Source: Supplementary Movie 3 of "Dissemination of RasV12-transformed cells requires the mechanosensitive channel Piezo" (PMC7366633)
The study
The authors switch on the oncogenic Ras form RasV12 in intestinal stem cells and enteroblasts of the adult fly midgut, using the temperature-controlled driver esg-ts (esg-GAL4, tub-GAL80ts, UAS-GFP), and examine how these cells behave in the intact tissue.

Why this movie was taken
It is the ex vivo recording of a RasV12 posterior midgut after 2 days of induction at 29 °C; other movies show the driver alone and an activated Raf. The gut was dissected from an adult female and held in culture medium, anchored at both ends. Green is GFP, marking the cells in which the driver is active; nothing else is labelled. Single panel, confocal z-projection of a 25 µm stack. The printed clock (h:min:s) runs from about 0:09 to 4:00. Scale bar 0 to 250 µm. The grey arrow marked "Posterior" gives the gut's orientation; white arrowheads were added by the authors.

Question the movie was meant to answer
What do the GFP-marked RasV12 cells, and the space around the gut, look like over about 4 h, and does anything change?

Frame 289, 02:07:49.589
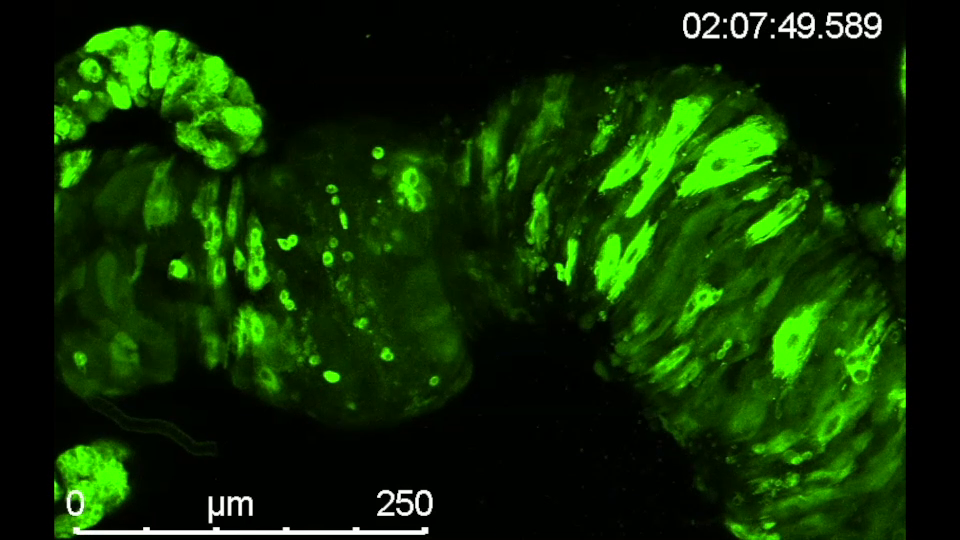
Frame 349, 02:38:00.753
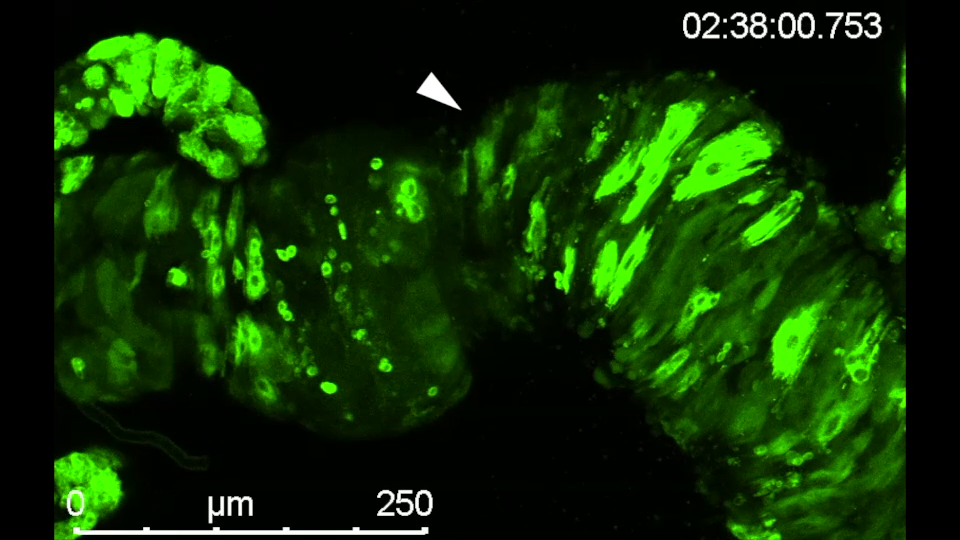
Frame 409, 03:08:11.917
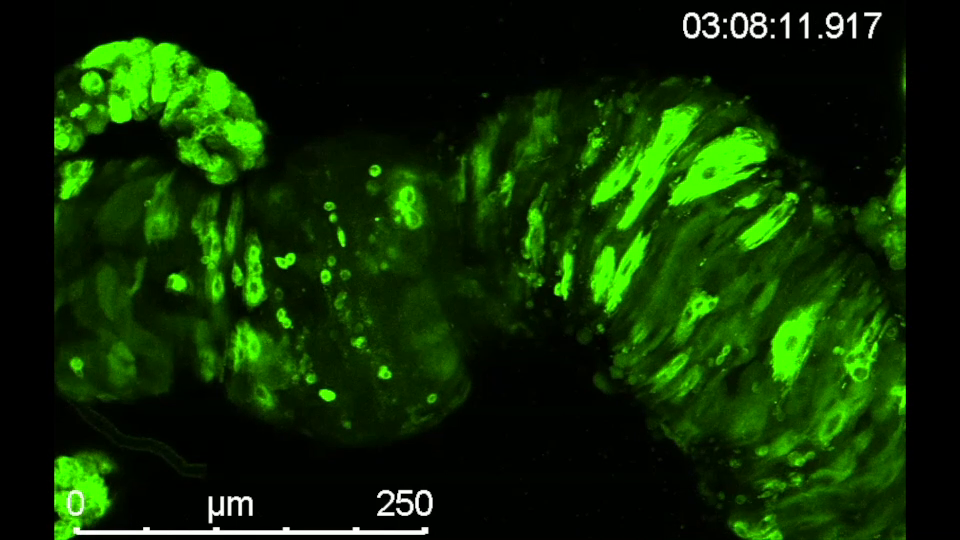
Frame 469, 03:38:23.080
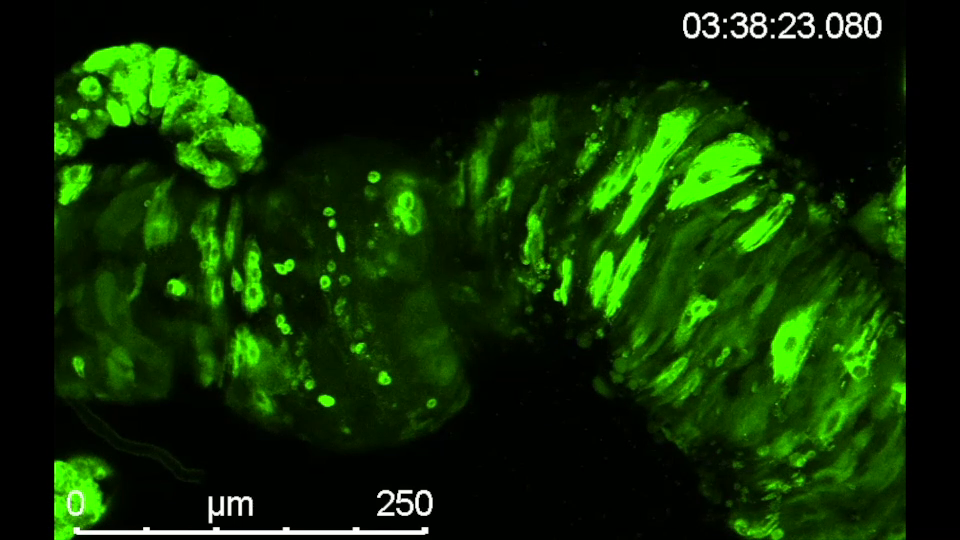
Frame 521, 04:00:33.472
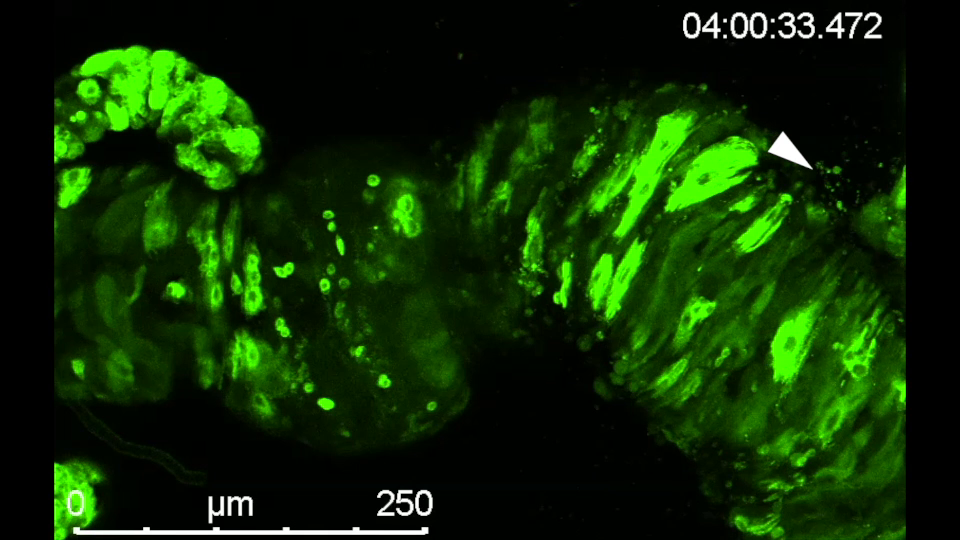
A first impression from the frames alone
A RasV12 cell casts off a large GFP-filled piece and stays in place with a new or remaining bleb. Seen: the bleb lengthens into a chain of lobes from 3:14. By 3:23 its end is a separate body 5 to 6 µm across, and the cell loses about as much bright area (28 µm²) as the body contains (24 µm²). The cell body holds its place and keeps an attached bleb to 4:00. Established: an apoptotic cell usually goes on to break up, and a retracting bleb is normally resorbed. Inference: shedding a large piece without dying resembles release of a giant vesicle or non-lethal cytoplasm loss. It could be a way for an oncogenic cell to leave tissue piecemeal, or to dispose of excess membrane and cytoplasm.

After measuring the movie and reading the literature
A cancer-gene gut cell sheds a large piece
One fly gut cell carrying the Ras oncogene appears to pinch off one GFP-filled piece about 5 µm across and stays in place for the remaining 37 minutes; the authors already show this very event as the release of an "extremely large extracellular vesicle".

What could not be tested comes first. There is one event in one cell, no membrane, death or nuclear marker, and only a projection every three minutes. Complete scission and parental survival are therefore inferred, and my two attempts at a control comparison failed: a search for split-off bodies and a spot count gave as many or more hits in control movies as here.

Within those limits the first reader saw correctly. Between frames 421 and 433 lobes grow leftward from the lower bleb of a slender RasV12 cell. At 440 a bright body of 23.7 µm², about 5.5 µm across, lies apart from it with a small trailing fragment. The brightest path between body and cell falls from 157-231 to 79 and then to values near tissue background. Through the moment of separation the path to the left neighbour was only 57-76, so the lobes belong to the slender cell. Afterwards the body lies against that neighbour, and the path there rises to 90-123; it is not shown to be free. The parent keeps its place, area and attached bleb for the remaining 37 minutes.

The reader's matched areas are not good evidence. The parent is saturated in Movie 3 and neighbouring lobes merge with it. In Movie 1, where the same cell is unsaturated, the fall of about 2,500 units resembles the body's content, but the cell's own baseline moves by about 1,600. The same bleb also lengthens and shortens several times earlier in that movie without losing a comparable piece.

None of this is new. Movie 1 is the authors' close-up of this cell, labelled "ELEV formation" at this moment. Figure 4a prints it at 3 h 5 min, three arrowheads on the released pieces. The text describes large blebs "eventually released as extracellular vesicles"; Figs 4b, 5e and 6h count them, with few in driver-only, Raf and piezo-RNAi guts; Fig. 7 draws a cell that stays in the epithelium while shedding them. Elsewhere, large oncosomes of 1-10 µm from non-apoptotic blebs and blebbisomes of up to 20 µm are known.

Piecemeal exit from the tissue and disposal of excess membrane are untested. Verdict: a real event, most likely giant-vesicle release (about 85%), and the source paper's own showcase example.

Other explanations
1. A thin tether remains: bridge values are near tissue background by frames 458-470 but projection cannot exclude it; about 10%.
2. The piece is a neighbour's protrusion: before and at separation its link to the slender cell was 157-231 while the link to the neighbour was 57-76; the stronger neighbour link afterwards (90-123) speaks for this rival but follows the body's movement toward it. About 4%.
3. Focus, drift or display artefact: neighbours keep their shape and Movie 1, with different scaling, shows the event. About 1%.
Separate question, compatible with release: the parent may be in an early death programme. No fragmentation in 37 min, but no death marker. p35 did not reduce dissemination; vesicle release with p35 was not reported in the passages read. Left open, roughly 10%.

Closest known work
PMC7366633 (source, opened): same cell, same event, same reading. Left as new: only a rough, inconclusive GFP balance.
PMC4484459 (opened): large oncosomes of 1-10 µm released from non-apoptotic blebs of DIAPH3-silenced prostate cancer cells, with a filmed release; same kind, cultured human cells.
PMC11906356 (opened): blebbisomes up to 20 µm, from cancer and normal cells, also from melanoma cells in zebrafish; they keep blebbing and carry organelles, neither of which is shown here.
PMC10753850, PMC12540046 (search abstracts only): commentaries on blebs and large vesicles.

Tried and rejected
1. Automatic search for split-off bodies (14-45 µm², from an object over 60 µm², persisting for three acquisitions): it found this event only at 1 of 3 thresholds (130) and returned more candidates in every control than here: RasV12 11/5/6, driver-only 9/14/20, Raf 34/46/59, piezo-RNAi 24/28/18 at thresholds 100/130/160. Only the driver-only count at threshold 100 was lower. It is dominated by crowded cells moving or touching, so it neither supports nor refutes genotype specificity.
2. Spot count outside the gut: rose here (8 to 36), but was 36-45 in driver-only, 1-7 in Raf and 10-33 in piezo-RNAi; not specific.
3. Area balance in saturated Movie 3, and the Movie 1 balance as proof of transfer (baseline fluctuation too large).
4. Movie 1, frame 378, 42.5 µm²: includes the authors' printed arrowhead (19.6 µm² alone), so not used. My first report also called this a scale-bar object; it is the arrowhead.

